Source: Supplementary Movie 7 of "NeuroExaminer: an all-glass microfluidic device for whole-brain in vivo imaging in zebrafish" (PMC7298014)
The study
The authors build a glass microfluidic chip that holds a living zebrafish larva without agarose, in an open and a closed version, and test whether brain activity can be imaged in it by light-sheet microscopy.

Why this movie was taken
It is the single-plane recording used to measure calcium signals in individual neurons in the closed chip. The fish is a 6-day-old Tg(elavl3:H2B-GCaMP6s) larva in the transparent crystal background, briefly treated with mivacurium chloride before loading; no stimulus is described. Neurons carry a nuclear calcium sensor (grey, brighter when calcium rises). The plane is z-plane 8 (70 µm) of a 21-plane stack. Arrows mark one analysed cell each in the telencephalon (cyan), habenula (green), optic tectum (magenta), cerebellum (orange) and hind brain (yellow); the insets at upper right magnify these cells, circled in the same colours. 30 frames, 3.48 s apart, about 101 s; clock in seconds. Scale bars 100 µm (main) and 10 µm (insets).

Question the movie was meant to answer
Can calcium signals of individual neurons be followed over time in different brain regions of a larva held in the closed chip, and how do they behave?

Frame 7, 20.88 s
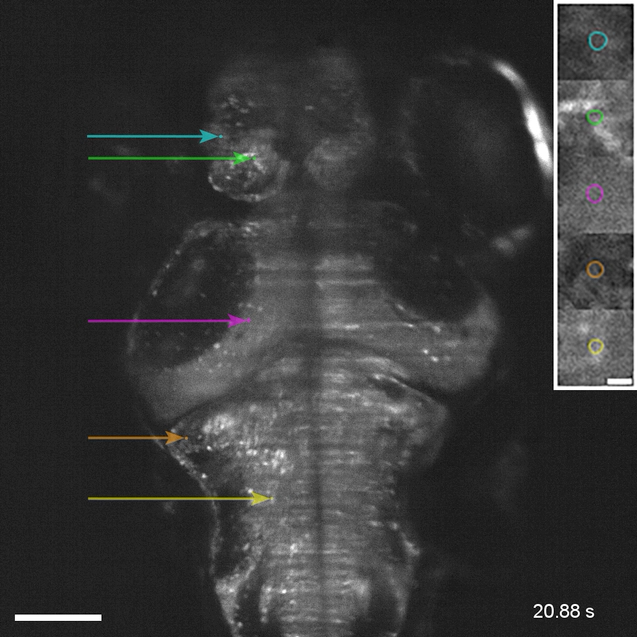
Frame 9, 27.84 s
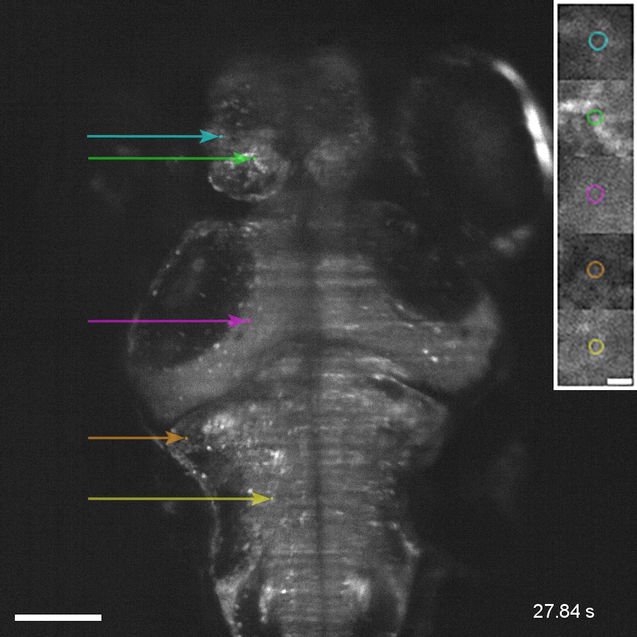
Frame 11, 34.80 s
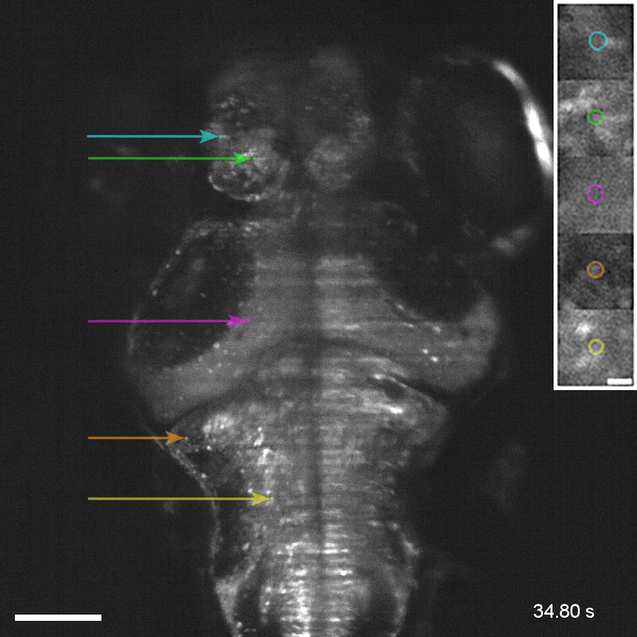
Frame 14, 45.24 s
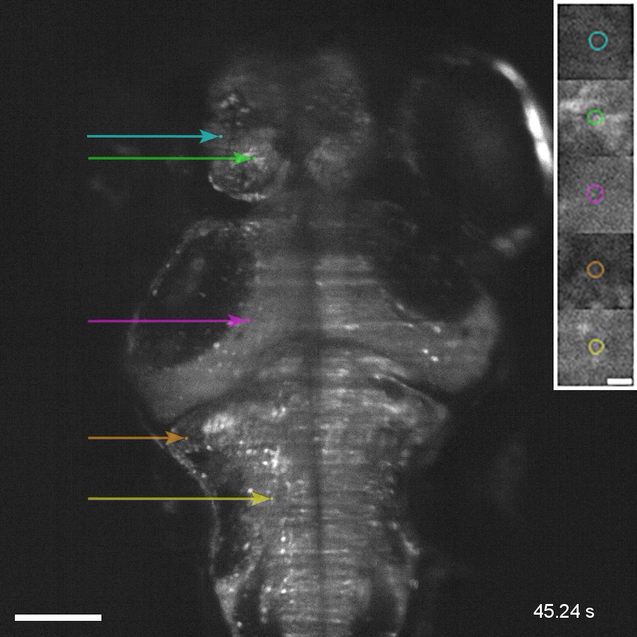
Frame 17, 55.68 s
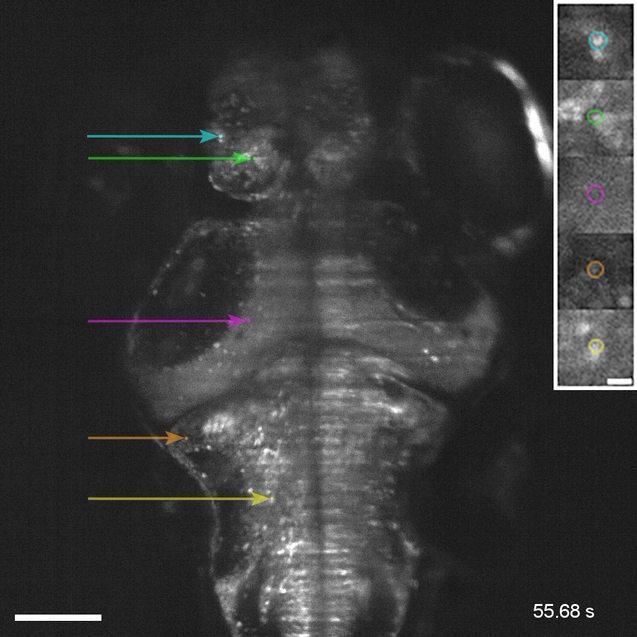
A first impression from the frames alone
Medial anterior cluster is active between bursts and grows brighter and more caudal from cycle to cycle. The cluster brightens as each burst fades and dims as the next begins. It looks moderate near 28 s, stronger near 49 and 73-77 s, and strongest at 90-97 s, when its caudal part toward the marked hindbrain cell is brightest. The alternation is in the notes; the progressive growth and caudal spread are not explained by a fixed two-state switch. Building excitability or changing recruitment is a guess, and slow depth drift could contribute.

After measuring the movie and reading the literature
A few hindbrain cells light up between bursts
In one fish larva, 9 of 37 neurons in a patch of left hindbrain grew brighter in the pauses between activity bursts over about two minutes, and two neighbouring ones clearly changed from lighting up with bursts to lighting up between them, before fading again.

Two limits come first: this is one fish, the only other testable fish showed no match, and cause was not tested.

The patch named by the first reader mixes cell types. Of 37 nuclei, 22 fire with the hindbrain bursts and only 3 are reliably dim during bursts and bright between them. The patch mean therefore peaks with bursts. What grows is a minority: 9 of 37 nuclei have higher pause levels at the fifth and sixth pauses of the recording than at the first two, and all 9 survive local background subtraction. The same holds for 17 of 504 nuclei outside, most of which follow a slow rise that does not reverse. Within the patch 5 of 9 reverse.

The clearest event is in two adjacent caudal nuclei. Early they are brighter in bursts than in pauses; from the fourth or fifth pause they are brighter in pauses, then the difference fades. In raw pixels they climb frame by frame within a pause. Slow indicator decay cannot produce a climb, though faster cycling remains a confound for the other risers: pause level correlates with time since the burst (rho -0.79), and 3 of 22 in-phase nuclei accumulate as well. The caudal shift of about 9 µm is measurable in the average, but as an order among cells it is only a trend (p = 0.085).

Movie 7 proved to be frames 21-50 of the ten-minute, 21-plane Movie 6, so both refuting tests could be run. Depth drift fails as the explanation: planes at 70 and 80 µm rise together, the summed depth signal rises and falls, and the projection shows the same cells. More cycles do not abolish the trend but show that it is transient, ending just after the movie does. Later the bursts stop and much of the hindbrain brightens, which may be a change in the animal's state or health; whether it is connected is unknown.

Known relatives are the left-right hindbrain oscillator with a similar period (PMC5608914) and the shifting heading bump (PMC10166860). Neither was shown here: no behaviour, cell type or right-side partner is available. What is left as new is a change of phase in two to five neurons. The source paper plots one marked hindbrain cell and does not discuss this group. The first reader saw something real, but it is narrower than described: few cells, transient, and unreplicated.

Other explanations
1. Depth drift carrying nuclei into plane 8: ~5%. For: slow drift exists (hindbrain correlation with the early 70 µm reference falls 0.99→0.85); depth centroid at the first small rise (frame 30, 80 then 71-74 µm) moves by several µm. Against: summed depth signal and projection rise; drift is monotonic while the signal reverses.
2. Slow-sensor summation as cycles shorten from ~35 to ~21-24 s: ~15% as main cause for all 9 risers. For: rho=-0.79 with time since burst; 3 of 22 in-phase nuclei do accumulate. Against: 16 of 22 in-phase nuclei stay flat; the two caudal nuclei rise within pauses and change sign of phase.
3. State change of a failing preparation as upstream cause: ~30%. For: bursts weaken (burst size versus pause level rho=-0.60, p=0.12, not significant), stop after ~frame 78, and many lateral nuclei rise monotonically; 17 risers lie outside the box, only 4 reversing. Against: the cluster peaks and falls while that later rise continues.
4. Displacement of a persistent anterior-hindbrain activity bump: ~15%. For: caudal shift of pause activity. Against: order trend not significant, only 1 faller below -40 in the box, total not constant, no ring shown.
5. Part of the left-right hindbrain oscillator: ~15% as identity. For: region and ~20 s period. Against: alternation here is with a caudal hindbrain burst on both sides; right counterpart not identified.
Rivals 3-5 overlap with a real signal.

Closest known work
Nearest: PMC5608914 (opened, passages): self-oscillating population in rhombomeres 1-3, left-right antiphase, period 19.9 ± 4.8 s. Same: region and time scale of slow alternation. Differs: alternates between sides; passages read describe no cell changing phase or being added over cycles. What is left as new is only the cycle-by-cycle change in two to five nuclei of one fish.
PMC10166860 (opened, passages): rhombomere 1 bump of sustained activity that shifts with directional swims. Same: persistent activity changing place. Differs: constant ring-like bump tied to turns.
PMC4841782 (opened, passages): ARTR, slow left/right turning states. Same broad region and time scale.
PMC12265949 (opened, passages): swim-suppressing lateral medulla cells anticorrelated with vigour, persistent after struggles. Same: an off-type group. Differs: lateral medulla, futility assay.
PMC8260785 (opened, passages): ramps before saccades within one interval.
PMC6134141 (opened, passages): suppression during visual motion, mostly cerebellum.
PMC10171858, PMC12803470, PMC12889612: search results only, not opened.

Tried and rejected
Depth drift rejected as main cause. Gain and bleaching rejected. Saturation hides the last cycles in Movie 7, so the unsaturated projection was used. A strict rostral-to-caudal wave was dropped: n=9, p=0.085. 'Whole cluster is between-burst' dropped: 3 of 37. Right counterpart: a patch at projection x~430,y~530 rises monotonically without reversal, not accepted. Open-chip fish, last 50 frames with 4 bursts: 6 of 468 nuclei anti-phase against 0-40 under circular shifts, so no repeat; the same measure finds 280 in-phase nuclei there. Link of burst size to pause level not significant. No close anoxia comparison found. The two caudal peaks are about 5 px apart and could be partly optically mixed.

